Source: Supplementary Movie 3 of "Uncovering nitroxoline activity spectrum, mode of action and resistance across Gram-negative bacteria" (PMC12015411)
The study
The authors test nitroxoline, a metal-binding quinoline antibiotic used for urinary tract infections, on many Gram-negative species, and study how it acts on bacterial cells and how resistance arises.

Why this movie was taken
It shows Escherichia coli on a 1% agarose pad of cation-adjusted Mueller-Hinton medium with 2 µg/ml nitroxoline, a concentration close to the minimum inhibitory concentration (2 µg/ml for the laboratory strain BW25113; the strain in this movie is not stated). Companion movies show Acinetobacter baumannii with and without 8 µg/ml nitroxoline; no drug-free E. coli movie is listed. Single panel, phase contrast, no fluorescent marker: cells look dark with a bright halo on a grey background. The methods, written for the A. baumannii movies, give a 60x oil objective, room temperature and one image every 15 min. The printed clock runs from 00:00 to 08:45 (h:min; 36 frames), which fits that interval. Scale bar 5 µm.

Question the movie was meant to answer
What happens to E. coli cells over several hours on this concentration of nitroxoline, in number, shape and appearance?

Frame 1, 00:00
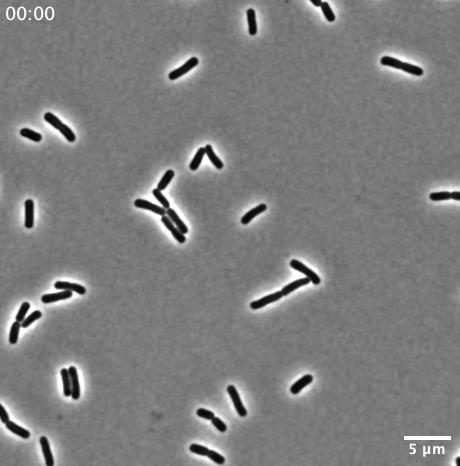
These are *E. coli* cells, rods built from a cytoplasm packed with protein, ribosomes and DNA, inside an inner membrane, a thin peptidoglycan wall and an outer membrane whose lipopolysaccharides are bridged by divalent cations such as Mg²⁺ and Ca²⁺. Normally a rod inserts new wall along its sides, lengthens at nearly constant width, then assembles an FtsZ-guided division machine at midcell and splits into two daughters, so on a pad one cell founds a flat microcolony.

Nitroxoline binds metal ions, and could therefore disturb metalloenzymes, intracellular metal balance or the cation-bridged outer membrane. At 2 µg/ml, about the MIC for a laboratory strain, the movie tests whether cells keep growing, stop, change shape or lyse. Phase contrast reports on this, because a dense cytoplasm looks dark and a cell that loses its contents turns pale.

At present the population looks intact and recently proliferating. About 35 rods, singly or in small groups, are roughly 2–5 µm long, smooth-sided and uniformly dark, with no ghosts, bulges or filaments. Several longer cells are pinched at midcell, and pairs still touch pole to pole, probably sisters from recent divisions. One still frame cannot show whether growth continues, and these divisions may predate the drug.

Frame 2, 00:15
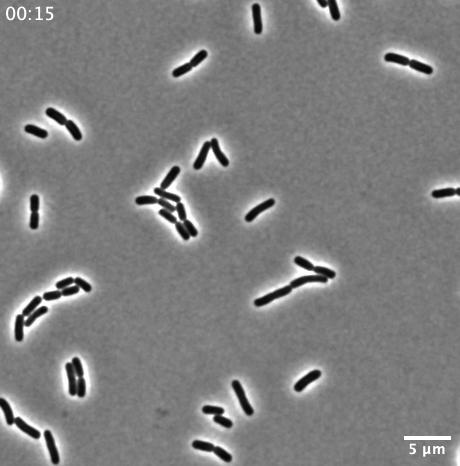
The cells are still growing and dividing, so nitroxoline has not stopped wall synthesis or the division machinery by this point. About ten rods now show a deep midcell cleft or have separated into two, including three in the central group, both members of the pair left of it, and several isolated rods. Some were already pinched at 00:00 and were finishing a division under way, but others had smooth sides and formed a cleft within 15 minutes, so FtsZ-guided constriction continues on the pad.

Rods that have not divided lengthened by roughly 10–20% at constant width, so side-wall insertion continues too. New sisters pivot at their shared poles as they lengthen and push on each other.

Cell number rose faster than length, leaving some daughters near 2 µm, probably because many cells were late in their cycle. No cell has lysed or bulged; the slightly paler rod inside the central group probably reflects its neighbours' halos. Any effect of metal binding may need longer to build up.

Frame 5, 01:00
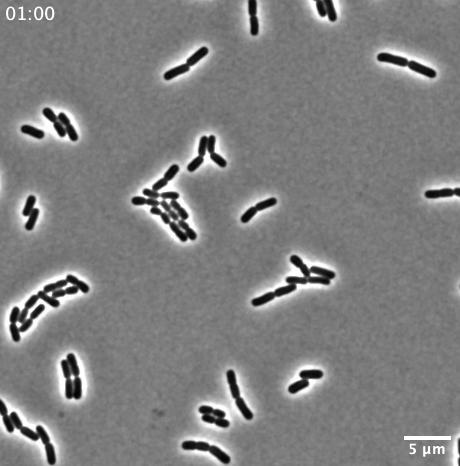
The population keeps dividing while its growth brakes hard, so the cells are getting smaller. Total cell area rose about 16% in the first 15 minutes but rises only about 4% in the last 15, a change in doubling time from roughly 70 minutes to four hours or more. Meanwhile the rods increase from about 48 to between 80 and 85, roughly 70% more, against about 20% more area over the same 45 minutes. Median length drops from about 2.4 to 1.9 µm, and many daughters in the central group are shorter still.

FtsZ-guided constriction evidently still works. A model fitted to *E. coli* data predicts that cells moved to poorer conditions favour division over growth for a while and so shrink (PMC10163005). Nitroxoline probably contributes to the braking: in the companion movies drug-free A. baumannii adds about a third more area every 15 minutes through this period, while drug-treated A. baumannii also brakes within the hour. That is another species at another dose, so room temperature or transfer to the pad are weakened as explanations, not excluded.

The pale rod in the central group lengthened and divided, confirming it was alive. Some sisters slip alongside each other as they lengthen. Response varies: one single rod beside the upper-left group has stayed near 2.7 µm since 00:15 without dividing. No cell has lysed, bulged or filamented.

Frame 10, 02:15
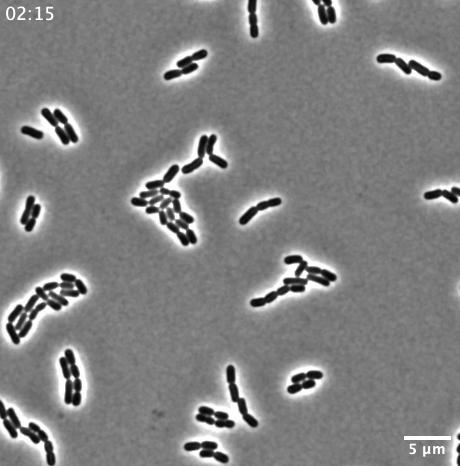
The population is still growing and dividing, but division continues to outrun growth. Cell number rises from about 85 to 115, some 35–40% in 75 minutes, while traceable lineages gain only about 14–22% in area and total cell area about 14%. Median length therefore falls again, from about 1.9 to 1.7 µm. Wall insertion and FtsZ-guided septation still work, since the new rods keep smooth, even outlines, but biomass now rises only 2–3% per 15 minutes. This fits nitroxoline disturbing metal balance and so metabolism, although adaptation to the pad or temperature could contribute. Crowding is an unlikely cause, because cells cover only about 5% of the field.

Sisters respond unevenly: in the left-hand pair, one divides while the other only lengthens. The single rod beside the upper-left group still neither grows nor divides, yet stays dark and intact, so it looks arrested rather than lysed. Elsewhere, daughters buckle at their shared poles and slide into side-by-side arrays.

Several rods inside the two largest groups look paler. Neighbours' halos probably cause this, since exposed cells remain dark, but early loss of density is not excluded. I see no clear lysis, bulging or filamentation.

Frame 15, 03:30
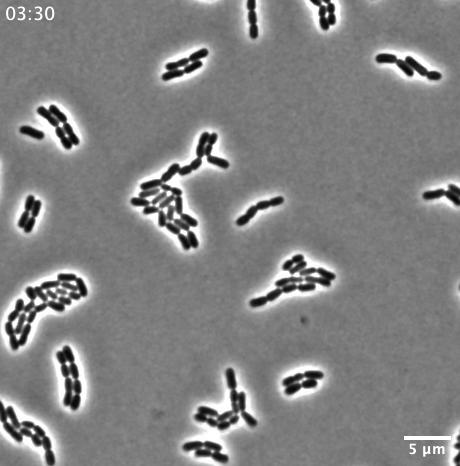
The population keeps multiplying, but growth settles near its slowest. Total cell area gains about 12% over these 75 minutes, a doubling time of roughly seven hours, with the lowest rate between about 02:30 and 03:00. Lineages differ: the stacked group at lower left gains about 11%, the chain right of center about 6%, and the top group nearer 20%. Cell number rises by about 20%, to around 140, so division again slightly outpaces elongation and median length falls to about 1.6 µm. Septation therefore remains active while biomass production is low, consistent with nitroxoline disturbing metal-dependent metabolism, although no drug-free *E. coli* shows the pad's own effect.

Late dividers are finishing: in the left-hand trio the sister that had only lengthened has now divided, giving four cells. The upper-right chain lengthens by about 10% without clearly dividing. The single rod near the upper-left group remains static; one of its ends fades at 02:45 and is dark again by 03:15, which points to a brief tilt out of focus rather than leakage.

The pale inner rods of the lower-left group divide too, which supports a halo effect rather than lost contents. The upper arm of the central group grows into the V-shaped group beside it, and near the bottom a chain folds at its middle joint and meets the adjacent group. I see no clear lysis, bulging or filamentation.

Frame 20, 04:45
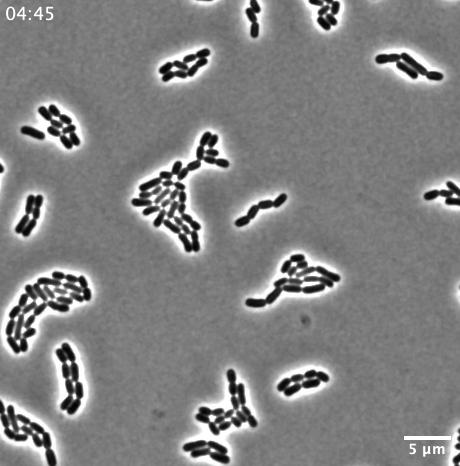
The population keeps growing and dividing more than four hours into exposure, and growth no longer slows. Total cell area gains about 14% over 75 minutes, slightly above the last interval, while cell number rises by about 20%, to around 170. Median length now holds near 1.5–1.6 µm, so the cells have almost stopped shrinking and division roughly matches elongation. Nitroxoline has therefore not stopped biomass production or FtsZ-guided septation. Growth may be settling at a reduced rate, which would fit a metal disturbance that cells tolerate, although no drug-free *E. coli* control tests this.

The upper-right chain lengthened by about 15% and one of its rods is now pinching at midcell, so it is slow rather than arrested. Near the top, a four-lineage group finishes several divisions to reach about eight cells, whereas the chain right of center lengthens without dividing. The single rod near the upper-left group remains nearly static.

Fresh daughters swing sideways in the upper-left and central groups, probably relieving compression as neighbours push. Pale inner rods remain intact, and I see no clear lysis, bulging or filamentation.

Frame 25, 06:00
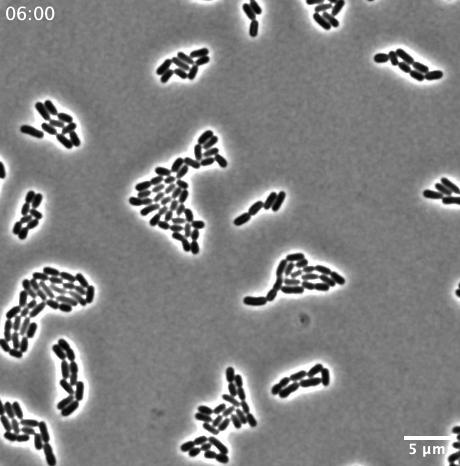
The population is still growing slowly, and division now shifts to lineages that lagged before. In the upper-right chain, the pinched rod and the long middle rods have split, raising five cells to about seven. The four-cell pack at the bottom reaches about seven, and the left-hand group goes from six to eight. By contrast, the top and upper-left groups only lengthen and stay near eight cells each. This alternation suggests that growth and FtsZ-guided septation remain coupled, each cell lengthening before it divides.

Most traceable groups gain roughly 12–20% in area, the group at lower right of center somewhat more, and cell number rises by about 18%, to around 200. That implies a mass doubling of about five to seven hours. Nitroxoline may therefore be slowing rather than blocking proliferation, although the drug's share of that slowness cannot be read without drug-free *E. coli*.

In the chain right of center, the end cell pivots at its pole and folds against its sister without dividing. The single rod beside the upper-left group remains static but dark. Inner rods stay pale yet intact, with no clear lysis, bulging or filamentation.

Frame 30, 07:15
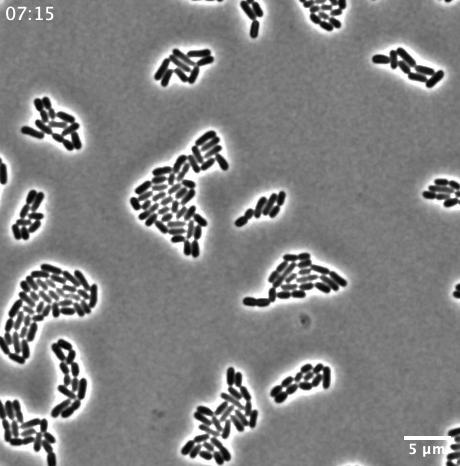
The cells continue the cycle of lengthening, then splitting, and division has passed to groups that mostly lengthened earlier. In the upper-left group, the two long outer rods and one lower rod split, taking the group from eight to about eleven cells. The chain right of center rises from four to six, including its folded end cell, so folding had not arrested it. Conversely, the top group and upper-right chain, with seven cells in the chain, only lengthen.

Total cell area gains about 16% and cell number about 20%, to around 240, while median length stays near 1.6 µm. The population is therefore not sliding toward arrest. Nitroxoline may be setting a slower pace that cells tolerate, but acclimation or declining free drug could also contribute.

The group at lower right of center divides almost together, from about seven to eleven cells, probably because its related cells retain similar cycle timing. Long, pale inner rods at lower left also divide, further evidence that they are alive. The growing upper-left group has now pushed against the single static rod, which stays dark but looks narrower, about 0.6 µm against nearly 0.8 µm earlier. Neighbours' halos may account for some of this, but slow shrinkage of a non-growing cell is possible. I see no clear lysis, bulging or filamentation.

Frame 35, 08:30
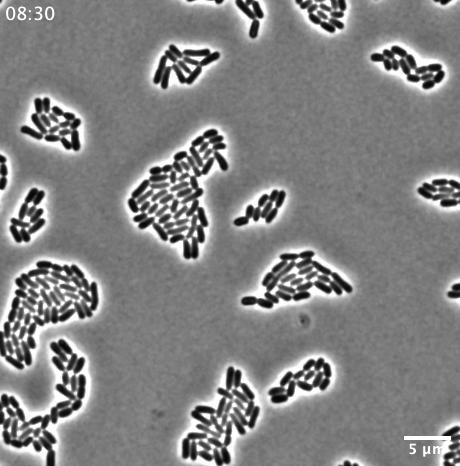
The cells keep proliferating to near the end of the movie, and the upper-right chain now catches up. Its seven rods first lengthened and buckled at their joints, then nearly all split during roughly the last half hour, giving about thirteen. Such clustering probably reflects shared cycle timing among relatives. The long inner rods of the top group divide too, raising it from eight to about eleven, while the left-hand group mostly lengthens.

The field now holds about 290 cells, about 20% more than at 07:15 and roughly eight times the start, or three divisions per founder. Most rods are about 1.5–2 µm long, shorter than the founders, whose median was about 2.5 µm. Total cell area has therefore risen only about threefold, so much of the increase came from cutting biomass into smaller cells. Over this interval alone area gains about 15% at steady cell length, so growth and division are now nearly balanced.

Expansion also brings the lower-left chain into contact with the corner microcolony. The rod at the upper-left group's edge stays static and dark but continues to look narrower, so it may be dormant or dying without lysis. With no clear lysis, bulging or filamentation, this dose permits growth here; how much nitroxoline slows it remains unmeasured without drug-free *E. coli*.

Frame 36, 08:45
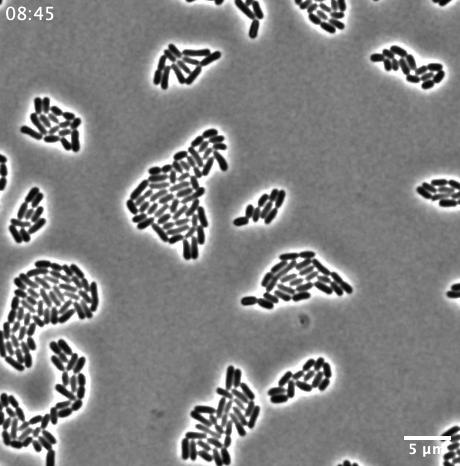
The cells are still dividing when the movie ends, so proliferation continues almost nine hours into exposure. In these 15 minutes, a long outer rod of the top group splits, as do a pale inner rod near the lower edge of the central colony and one in the bottom colony. A rod in the right-hand arm of the group right of center also appears to separate. Most other rods barely change, as expected when cell number now doubles about every four hours, and total cell area widens by only about 3%.

Septation of the pale rod again argues that the paleness of packed cells is optical rather than leakage. The rod at the upper-left group's edge remains dark and undivided.

Over the whole movie, the cells became about eight times more numerous and generally shorter, while total cell area rose about threefold, and they kept their rod shape without evident lysis. Nitroxoline near the MIC therefore neither killed nor arrested this population as a whole. Growth braked within the first hour and then held at a low rate, and metal disturbance by the drug is a plausible but unproven cause. The MIC itself may also differ on this pad or in this strain.

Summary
*E. coli* cells lengthen by inserting side-wall material, and FtsZ-guided septation splits each rod into two. Nitroxoline binds metals; in *E. coli* it is reported to raise intracellular copper and zinc, destabilise Fe–S clusters and disturb the cation-bridged outer membrane (PMC13358727). Yet lengthening and division both continue in this movie.

Growth brakes hard in the first hour: total cell area rises about 16% in the first 15 minutes but only about 4% per 15 minutes by 01:00, then 12–16% per 75 minutes. Division slows less. About 37 rods at 00:00 become 80–85 by 01:00, 115 at 02:15, 140 at 03:30, 200 at 06:00 and nearly 300 by 08:45. Median length therefore falls from about 2.5 µm to 1.9 µm at 01:00 and 1.6 µm by 03:30, then holds. After the first hour number doubles about every four hours and mass about every five to seven. Growth does not slide toward arrest, and later lineages alternate between lengthening and dividing.

Daughters pivot at shared poles, slide side by side and build flat colonies, some of which meet. One rod beside the upper-left group lengthens slightly early and then stays static. Packed cells look paler, but they keep dividing, so neighbouring halos probably explain this.

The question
At this concentration, *E. coli* keeps multiplying for almost nine hours. Number rises about eightfold but total cell area only about threefold, so the cells become shorter (compare 00:00 with 01:00 and 08:45), and they remain smooth rods that are dark wherever exposed. I saw no clear lysis, bulging or filamentation, and only one followed rod never divided.

The movie answers clearly for number, shape and gross appearance, as 04:45, 07:15 and 08:45 show. It answers only partly for nitroxoline's effect. In the companion movies, drug-free A. baumannii grows without early braking, doubling its area about every 35 minutes until it crowds the field near 02:00, while cells on 8 µg/ml brake within the hour, nearly stop, and a few later turn pale. This makes a drug effect on *E. coli* plausible and a slow pad or room temperature alone less likely, but species and dose differ and drug-free *E. coli* is missing. The strain, and therefore its MIC, is unstated, and phase contrast would miss subtle membrane damage.

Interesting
Cells divided rapidly in the first hour while growth braked, then stayed small. This may be reductive division after a drop in growth rate, as a model fitted to *E. coli* data predicts for nutrient downshifts (PMC10163005). I am confident of the pattern, not its cause. Matched *E. coli* pads with and without drug, at 37 °C and room temperature, with or without added metals, would separate the causes.

One rod stopped growing after about 00:15 but stayed dark while its neighbours multiplied. Late in the movie it looks narrower, falling from about 0.8 to 0.55 µm, partly perhaps because of neighbours' halos. It may be dormant, damaged or dead without lysis. The arrest is clear, but it is a single cell. Washing out the drug, with a membrane-potential or viability dye, would test recovery.

Lineages differed in pace, and relatives sometimes divided together: the upper-right chain was slow to divide, then went from seven to about thirteen cells between 07:15 and 08:45. Inherited size, cycle timing or metal stores could contribute. I am moderately sure of the clustering, because few lineages were followed. Lineage tracking against shuffled lineages would test it, and reporters of copper or zinc excess and of iron starvation would test the metal idea.

